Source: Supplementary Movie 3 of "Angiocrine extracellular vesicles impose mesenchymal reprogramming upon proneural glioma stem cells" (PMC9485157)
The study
The authors grow patient-derived human glioblastoma stem cells (GSCs), of proneural or mesenchymal subtype, in serum-free medium. They test how material released by endothelial cells, including extracellular vesicles (EVs, small membrane-bound particles), affects the GSCs' growth, shape, movement and molecular markers.

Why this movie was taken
It is the control for a companion movie in which the same cells receive endothelial EVs. Here, a sparse culture of proneural line GSC157 is incubated with EVs purified from the tumour cells' own conditioned medium ("own EVs", OEVs). It is a single-panel, label-free, greyscale transmitted-light time-lapse from an Incucyte live-imaging system; no fluorescent marker is visible. The text says these cultures were recorded for up to 4 days; the general Incucyte method gives a 10x objective and one image every 30 min for 7 days, so the exact interval and length of this file are uncertain. No clock or scale bar is visible in the frames checked.

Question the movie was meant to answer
How do proneural GSCs arrange themselves, move and change shape over days when given their own EVs?

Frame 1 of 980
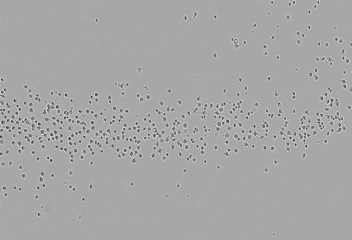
These are glioblastoma stem cells of the proneural line GSC157, the self-renewing, tumour-propagating cells of a glioblastoma, grown without serum so that they are not pushed to differentiate. In such medium GSCs typically adhere weakly to plain plastic and strongly to each other, so from other work single cells are expected to crawl or drift into contact, hold on through cadherins and other adhesion molecules, and build floating or loosely anchored spheres that grow by division. Where they grip a substrate, actin-driven protrusions let them spread and migrate instead. Which course they take depends partly on outside signals, including EVs, which carry proteins, lipids and RNA between cells. Here the cells receive only their own EVs, so the movie tests their baseline behaviour against endothelial EVs.

At the start the population is dispersed and unspread: nearly every cell is compact and rounded, as expected soon after dissociation and plating, with no long processes resolved. Most are single, with some pairs, short chains and small loose groups, but no spheres. They lie in a dense band with sparse cells on either side, probably because settling or medium flow gathered them there. The smallest specks may be debris or dying cells. One frame cannot show whether any cell is attached or motile.

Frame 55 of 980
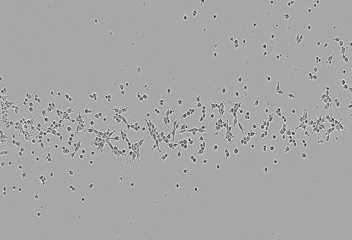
Cells in the crowded band are attaching, spreading and pulling together into chains and branching clusters. The change is gradual: a few cells turn angular first, then more become spindle-shaped with short pointed processes, and neighbours link end to end while bare gaps open between groups. Actin-driven protrusions gripping the substrate, probably through integrins, would produce these shapes, with cadherin-type contacts and contraction holding neighbours and drawing them in. The clusters remain flat and irregular, so these are not yet spheres.

Most sparse cells outside the band stay round and close to where they began, which argues against bulk drift as the cause of the clustering. Spreading is thus commonest where neighbours are near, perhaps because touching cells stabilise each other's protrusions or because shared secreted factors and matrix build up there. Crowding alone does not suffice, since many rounded cells and compact pairs or triplets persist within the band. Some division may contribute, but I cannot resolve it here.

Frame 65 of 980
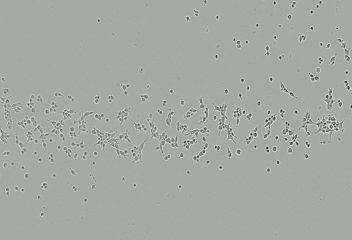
The linked GSCs are now remodelling their contacts, and some chains are drawing into more compact clusters. The clearest case is at the far right of the band, where a loose, branched network has gathered into one dense, star-shaped group with pointed processes still radiating from its edge. Cortical actomyosin tension acting through cell-cell adhesions could pull the bodies together while the outer cells keep their grip on the substrate. Cell crawling would contribute too.

The contacts are reversible: in the middle of the band, long crossed spindle cells shortened and regrouped, and a bridge between two neighbouring chains formed and then opened again. A thin process also came to span the gap between a compact group and the adjacent chain, perhaps under tension. Outside the band, two cells extended toward each other and joined end to end, so spreading needs only a near neighbour, not a crowd. Most isolated round cells barely moved, and no smooth spheres have formed.

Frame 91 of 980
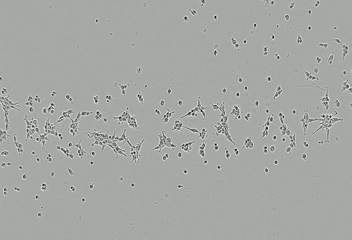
The GSC chains are being sorted by tension: bridges between clusters hold, break or shorten, and the band resolves into fewer, denser star-shaped groups. In mid-band, a cluster's thin process joined the neighbouring long chain. The chain's near end then gathered into a knot and separated from the rest while still tethered. The tether later shortened and the knot merged with the tethering cluster, while the remaining cells drew into a separate star. This sequence suggests that processes bear load, with actomyosin contraction and crawling probably sharing the work. Nearby, two clusters and a spindle-shaped cell linked into a three-armed group, and one stretched cell still bridges two compact knots.

The far-right star kept its arms and is now connected to the cluster beside it, so compaction has not meant detachment. The pair outside the band that had joined end to end shortened into a compact group, so its elongation was temporary. Many isolated cells remain round and nearly stationary, and smooth spheres are still absent.

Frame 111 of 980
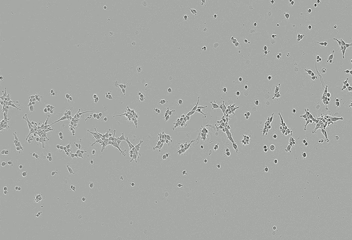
The GSC network is coarsening: neighbouring clusters fuse while weak links fail, leaving fewer, larger groups. On the left of the band, two adjacent clusters drew into one dense star, its outer cells still holding pointed arms, and two smaller groups joined into a curved chain. The mid-band column took in the compact cluster beside it, and the far-right star packed closer to its connected neighbour.

The stretched cell bridging two knots let go of one and was taken into the other. The knot that kept it then joined the three-armed group above, forming one long group. The freed knot merged with a short chain below it, rounded up, and then quickly put out thin processes, one reaching toward the column. A right-hand chain split in two. This is what competing actomyosin pulls on adhesions of unequal strength would probably produce.

Below the band, a rounded group moved and merged with a single cell without obvious spreading, so merging does not require a spindle shape. Nearby, one isolated round cell became two in place from one image to the next with no partner approaching, most simply a division. Many isolated cells stay round, and smooth spheres remain absent.

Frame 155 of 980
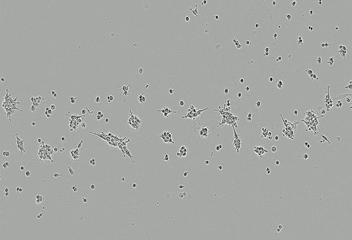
The GSCs have shifted from building chains toward compaction: contraction and fusion are turning most of the linked networks into rounder aggregates with shorter arms. The far-right star and its connected neighbour fused into one dense cluster, which kept a long arm until late, then lost it. Withdrawal of outer-cell processes would fit cell-cell cohesion and cortical tension winning over grip on the substrate.

The outcome is not uniform. The mid-band column thinned and split into a dense upper star and a lower group, but a thin tether persisted, so that link bore stretch without failing. To its left, a long chain balled up, then put out arms on both sides again, showing that compaction is reversible.

Compact groups also travel: the large left star tightened first, then moved as a unit by about its own width, probably through its short edge protrusions. These aggregates may be precursors of spheres, but their edges remain spiky. Many isolated cells still stay round.

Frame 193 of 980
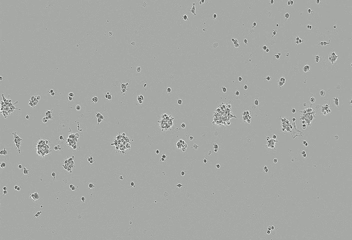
The GSCs are now gathering into sphere-like aggregates as cohesion and contraction overcome much of their grip on the substrate. The long two-armed chain held its shape at first, then shortened into a rounded cluster. In the mid-band column, the persistent tether soon disappeared as the lower group joined the upper star, suggesting that the link pulled the groups together rather than failing. Such abrupt collapse fits release of substrate adhesions under actomyosin tension.

Between these two, small clusters first withdrew their arms, then travelled and fused in successive encounters; the last merger enlarged the upper star. Their varied paths among nearly stationary single cells argue against uniform drift. Rounded clusters can thus remain mobile, perhaps because weak anchorage lets surface protrusions move the whole group.

The aggregates still have bumpy or spiky edges, and the large left star keeps radiating arms, so rounding is incomplete. Fusion explains much of the enlargement; division cannot be resolved.

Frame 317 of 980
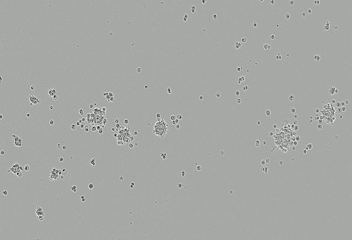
The GSC aggregates now move farther and keep fusing, while their edges loosen into halos of separate round cells. Two left-hand clusters merged early, and the product later travelled to sit beside the next cluster without fully joining it. The large upper-mid aggregate travelled furthest: it first moved up out of the band, then came down past the central aggregate without joining it, picked up a small cluster, paused, and finally moved right and fused with the right-hand group. It covered this loop in uneven jumps, some of nearly three diameters between images. Such moves past nearly fixed single cells probably mean substrate grip failed and the sphere drifted or rolled. I earlier argued against uniform drift, but selective drift of detached aggregates remains possible.

Most long arms have shortened, including the spindle group at far left, as expected if cohesion is replacing spreading. Yet cohesion is incomplete: one left cluster loosened and shrank. The halo cells, which built up gradually, could be shed, recruited or newly divided. Division does occur: below the band, a lone cell that had kept its place as a single became a tight pair from one image to the next, with no partner approaching. The large left star has left the field.

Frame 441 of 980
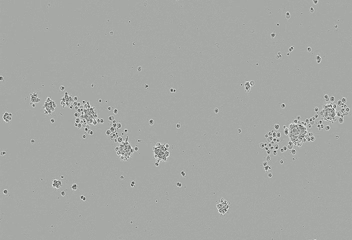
The GSC aggregates have become compact, mobile cores within a looser population, and cohesion between core and periphery is weak. The large right-hand core tightened and moved toward its neighbour, leaving a patch of separate round cells behind. On the left, two cores shifted downward, and loose cells from the first now form a trail toward the next large aggregate. The periphery therefore probably does not share the core's strong contacts. Loose cells increased as the right core narrowed, which favours shedding as a contributor, though compaction plus division or recruitment would look similar. Division is active at least among isolated cells: two more stationary singles below the band each became a pair between images, with no partner approaching.

Fusion among the large aggregates has slowed: all five remain distinct. Smaller clusters appear, vanish or relocate between nearly fixed singles and pairs; one settled against the large left aggregate, and another appeared abruptly below the band. Such jumps fit floating or barely anchored spheres carried by medium better than crawling. Among the sparse cells at upper right, many have gone, and a small cluster has formed nearby, so some were probably gathered and others lost from view.

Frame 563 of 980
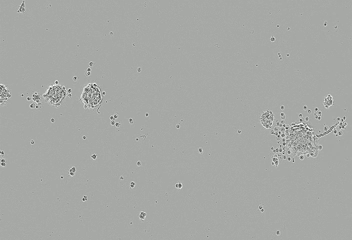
The GSC aggregates have resumed fusing, so the slowdown I noted earlier was only a pause. On the right, a large sphere entered from outside the field and stopped beside the resident core, with loose cells still between them. The neighbouring core, found higher up as it arrived, docked on the newcomer first and was absorbed. Only later did this body meet the resident core, while a further, fainter body at the field edge attached as a side bulge. The lobed mass then rounded and took in much of the bulge. Rapid contact followed by slower rounding fits cadherin-type adhesion and cortical tension rearranging cells to reduce exposed surface. Growth this abrupt is mainly fusion, not division.

On the left, the third core jumped well away from the second, later came back and docked against it; their cleft closed within a few images. The first core jumped out of its halo, docked on a smaller cluster and rounded with it. Its halo cells were left near the old site and then thinned out, so core and halo were weakly joined.

Small clusters also formed or moved in around the right-hand patch. A rope-like strand now links the right mass to loose cells. It swings between images, which fits matrix or a stray fibre better than cells gripping the dish.

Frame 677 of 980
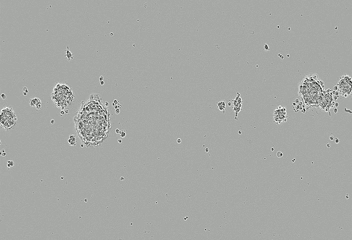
The GSC spheres are still merging like cohesive droplets, while their weakly held outer cells get left behind. The large right-hand mass left its place abruptly, leaving halo cells scattered behind. After a short absence a body of similar size entered at the lower right edge and crossed the field in three large jumps to dock against the lower of the two left spheres. It is very probably the same aggregate, carried by medium past cells that held their positions. The docked pair first kept a deep cleft, which then filled to give one oval body; this slower phase fits cells exchanging contacts under cortical tension.

Many small groups below the band also shifted or disappeared, so weak anchorage is widespread. On the right, stragglers regrouped into a compact cluster with a ring of loose cells. At the very end a much larger sphere arrived there within one image and docked on it, making a lobed pair.

Grip on the substrate is not lost, however. The upper left sphere put out a thin process on one side, then the other, and withdrew both, while two small clusters became angular or elongated. Rounding therefore coexists with continued protrusive activity.

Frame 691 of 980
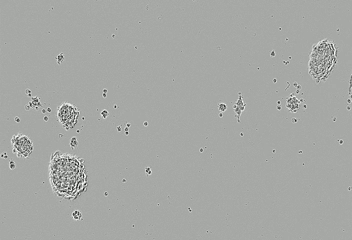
The GSC spheres continue to consolidate, then are abruptly displaced, separating strong cell-cell cohesion from weak substrate grip. At first the changes are gradual: the lobed aggregate on the right draws in its side bulge and rounds, as expected if cells keep exchanging contacts under cortical tension. The large left sphere becomes rounder too, while a small cluster near the upper left sphere loosens into separate cells.

Then, between closely spaced frames, spheres of matching sizes reappear elsewhere: those on the left lie lower, and the right one lies higher. Their paths are unseen, but opposite, sudden shifts without arms fit medium swirling rather than crawling. Many single cells and the spindle-shaped group keep their relative positions, with only a slight common offset; plate handling or a medium change is therefore a likely cause. The spindle group still holds pointed processes, probably anchoring it. The large spheres survive as whole bodies, although the right one has lost its close halo.

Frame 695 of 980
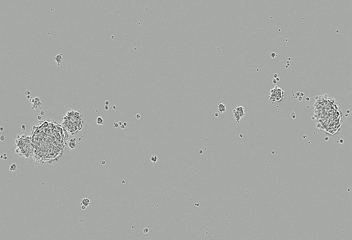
The GSC spheres are carried into new contacts, which gives cohesion another chance to merge them. On the left, the largest sphere has moved up between its two smaller neighbours, and all three now touch or overlap in projection. Their outlines remain distinct, so this is an encounter, perhaps early docking, but not yet fusion. Adhesion would have to hold the bodies together before cortical tension and cell rearrangement could round them into one.

On the right, a sphere of similar size now lies well below the former one's position; it is probably the same body, although the mass at the field edge has also gone. These shifts largely reverse the previous ones while many single cells hold their places, which strengthens the case for medium movement over crawling.

The spindle-shaped group has withdrawn its long upper process and compacted almost in place. Contraction probably drove this, and its staying put means that long processes are not essential to its anchorage, as I had suggested.

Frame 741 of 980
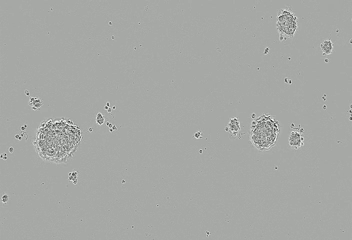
The three docked GSC spheres complete their fusion, one after the other, into a single round body. The smaller left partner loses its boundary first. The right partner keeps a cleft, and briefly a thin process at its edge, before the cleft fills and the lobed mass passes through an oval to a near-sphere. The three were cohesive enough to hold together, and gradual cell rearrangement under cortical tension probably did the rounding. The final body is no larger in outline than pooling the three would predict, so division is not needed to explain its size.

Contact, though, has to last. On the right, what is probably one large sphere moves far down and back, and now lies between two small clusters with gaps still open. Its path fits a body carried by the medium.

The former spindle group rounded up beside its small neighbour. By the next image both had been replaced by one larger cluster lying between their sites, so they very probably fused. That cluster stayed close by and is now the one on the left of the large sphere. Withdrawing long processes thus led the group to merge, not to drift away.

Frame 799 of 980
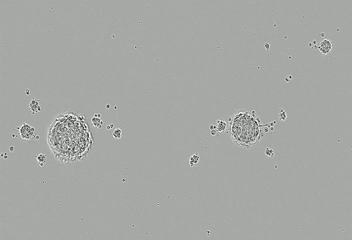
The largest GSC sphere has reached a quiet, cohesive state, while the smaller one on the right is still growing by capture. On the right, the sphere first met the small cluster on its left: the cluster touched it, then was gone as a pointed bulge appeared at that edge and flattened. Later the cluster on its other side closed its gap, docked as a side bulge and was largely absorbed as the sphere rounded. This repeats adhesion followed by tension-driven rounding, and contact here lasted long enough. Some cells remain outside as loose stragglers, and a thin, straight strand now reaches out to them. It could be a protrusion or stretched matrix; intermittent thin processes at the same edge favour protrusion.

The large left sphere shifts slightly and becomes somewhat taller, but shows no clear fusion or obvious growth. Small clusters arrive beside it and linger without joining, so proximity alone is not capture. Their abrupt appearances fit drifting bodies, whereas many single cells hold position. The upper-right sphere slid out through the top, was back near the corner a few images later, and then passed out at the right edge, so its absence is not cell death or dissolution.

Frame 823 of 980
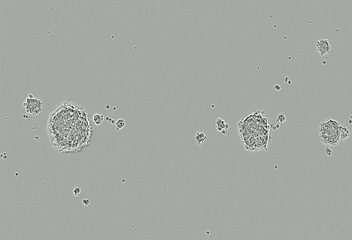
Capture now works mostly on the small GSC clusters, while the largest sphere only deforms. To its left, one cluster first turns angular with short points, showing that its outer cells still protrude. Its neighbour stretches, rounds again, then abruptly leaves its site just as the angular cluster enlarges. They very probably fused, and the product quickly rounded, leaving loose cells behind. The jump between sites suggests drift or sudden release brought them together, with cohesion then holding them.

On the right, the smaller sphere loses its thin strand early while the stragglers stay put, so the strand was not needed to hold them; retraction or detachment are both possible. A small cluster then closes in, docks at its lower edge and is probably absorbed. A third sizeable sphere enters from outside the field and later carries clusters at its side and lower edge.

The largest sphere elongates, rounds again and shifts upward, without clear growth. Small clusters beside it still do not join.

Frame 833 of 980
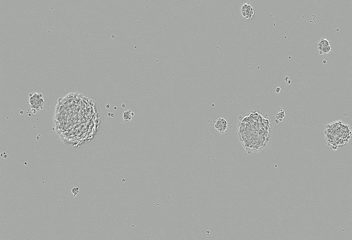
The GSC spheres keep growing by capture, most clearly at the far right. The sphere there first draws in much of its side bulge while the cluster below it stays separate. That cluster's site then empties abruptly as a knob appears on the sphere's lower edge, so it has very probably docked. Adhesion holds each new arrival, and cortical tension then rounds the joined body.

Between the main spheres, one small cluster vanishes while its neighbour carries a bump and then rounds up. Fusion is likely, though their meeting is unseen. The cluster touching the largest sphere also disappears as the sphere shifts upward. It may have been taken in or dispersed into the loose cells nearby, so my view that such clusters do not join is less certain.

One of the lower pair of clusters moves and later disappears, while its partner shows no obvious growth, which favours drift over fusion. Another cluster appears suddenly near the upper edge while singles hold position, again as expected for weakly anchored bodies. The upper-right cluster has smoothed, probably by retracting its edge protrusions.

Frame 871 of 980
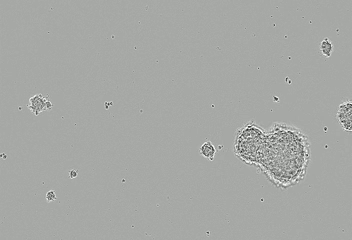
The GSC spheres undergo another two-speed merger: medium probably brings two large bodies together, then cohesion joins them. The largest left sphere shifts down and then leaves its site abruptly, while many single cells and the cluster beside it stay put. A mass of similar or slightly larger size then enters at the right edge and reaches the smaller sphere there. It could be the same body, but its path is unseen. A small cluster lay in the gap between the two, moved onto the smaller sphere as a bulge facing the newcomer, and was taken into the neck as they joined, so it probably bridged them and made first contact. The narrow neck then widens steadily into a broad waist, as expected if adhesion recruits more cells across the contact and cortical tension reduces exposed surface. Both lobes remain distinct, so rounding is incomplete.

Just before, two small clusters had shifted toward the far-right sphere and then vanished from there. One may have become the bridging cluster; the other may have been captured. The left cluster gains a side bulge after a smaller group appears nearby, so docking is likely. The quiet state I assigned to the largest sphere was therefore only temporary.

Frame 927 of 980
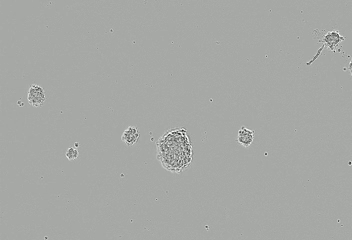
The GSC bodies now show how much stronger their cell-cell bonds are than their grip on the dish. The two-lobed mass swings around and moves as one piece without its lobes parting, so the new junction already bears load. It then leaves the field with its waist still unfilled, so its final rounding is unseen. A clearly smaller large sphere, probably a different body, first appears at the right, almost against a medium sphere there, but moves on without joining it. It passes along the top and comes to rest mid-field in abrupt steps, as expected of drift. There it touches a small cluster; by the next image a similar cluster lies free at its side, so that contact probably broke instead of leading to capture. The medium sphere leaves through the top.

Slower remodelling continues: the left cluster absorbs its side bulge and rounds, and the lower pair is replaced by one larger cluster, probably by fusion.

At upper right, two small clusters join into one, which turns spiky and is ringed by loose cells or debris. A long strand first lies free beside it and later touches it. My earlier preference for protrusion therefore cannot be extended to every strand; this one is probably matrix, a fibre or detached cell material.

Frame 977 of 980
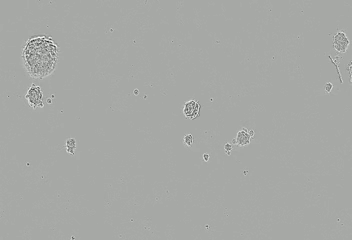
By the end, the GSCs live as compact, weakly anchored spheres, and contact between them does not guarantee capture. The largest sphere stays mid-field at first, then abruptly appears against the small lower-left cluster. It soon moves on toward the upper left, leaving that cluster behind, so they either overlapped only in projection or parted before adhesion could build up. It now lies just above another cluster, apparently unfused and without clear growth. Fixed specks nearby again favour drift in medium. Some of these may be debris or dead cells, not quiet GSCs.

Smaller-scale gathering continues: the lower-left cluster probably took in its satellite early, while the right-hand cluster gained round cells at its edge and a small group beside it.

At upper right, the spiky cluster smooths and loses its surrounding specks, probably by retraction plus uptake or dispersal. The strand separates and turns independently, which strengthens the case against it being a protrusion. The early spread networks have not returned in this field.

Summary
GSC157 cells build spheres mainly by gathering and fusing, as cell-cell cohesion overcomes substrate grip. Times are frame numbers because the interval is uncertain; each original image is held for about four frames, so an abrupt move means one imaging interval. At frame 1 the cells are rounded and dispersed, mostly single. By frame 55 many in the crowded band spread and link into chains, and through frame 111 bridges between chains join, break and shorten, probably under actomyosin tension. Between frames 111 and 193 arms withdraw and networks compact into bumpy aggregates, though some compaction reverses. From about frame 245 aggregates are weakly anchored, shed or gather loose cells, and make abrupt moves that fit drift in medium better than crawling. Chance contact then allows fusion: three docked bodies at frame 695 round into one by frame 741. A later two-lobed mass (frame 871) leaves the field before rounding. By frame 977 compact spheres and small clusters remain, with no return of the spread network. Some isolated cells become pairs in place (frames 95–99, 283–287, 317–321, 361–365), most simply by division, but division inside aggregates cannot be seen, and bodies entering and leaving prevent any estimate of total growth.

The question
With their own EVs, these proneural GSCs first spread briefly into branched chains (frames 55–155), then contract into aggregates (155–193) and persist as mobile, fusing spheres (317–977). Early movement includes protrusion, contraction and short shifts of whole clusters; later long moves are probably mostly passive. Elongated shapes are largely temporary, although a spindle-shaped group lasts to frame 691 and thin processes appear near frame 797.

The movie answers the descriptive question clearly for arrangement and shape, but only partly for movement: some long moves can be followed in steps (frames 241–309 and 605–617), while others go unseen. In the companion movie with endothelial EVs, cells also spread and link early but keep processes and networks to the end. That starting patch is denser, and one field per condition cannot show that OEVs cause the spheres; a no-EV condition and replicate fields are needed.

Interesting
1. Sphere size reflects fusion. Three bodies become one by frame 741, so large spheres here are probably not clonal, and size is a poor measure of self-renewal. Aggregation is a known confounder of sphere assays in breast tumour cells too (PMC7865010). I am confident of the fusion, less so of clonality. Mixing two differently labelled GSC157 populations and scoring mixed spheres would test it.

2. Adhesion seems to switch from spreading to cohesion between frames 111 and 193. Falling integrin grip, rising cadherin adhesion or stronger contraction could each explain it. The shape change is clear; its cause is a guess. Live actin and cadherin reporters, laminin coating, and myosin or cadherin inhibition would separate these.

3. Capture is selective: loose cells and small clusters linger beside large spheres (frame 799), an aggregate passes another closely without joining (frame 283), and one sphere leaves a cluster it had overlapped (by frame 977). Dissociated neural stem cells can adhere irreversibly after about 5 s of close approach (PMC3367915), so brief contact alone may not explain this. The bodies may be less adhesive, dying, or at another height. My confidence is moderate to low. Viability dyes, cadherin staining, three-dimensional imaging and forced-contact assays in still medium would distinguish these.

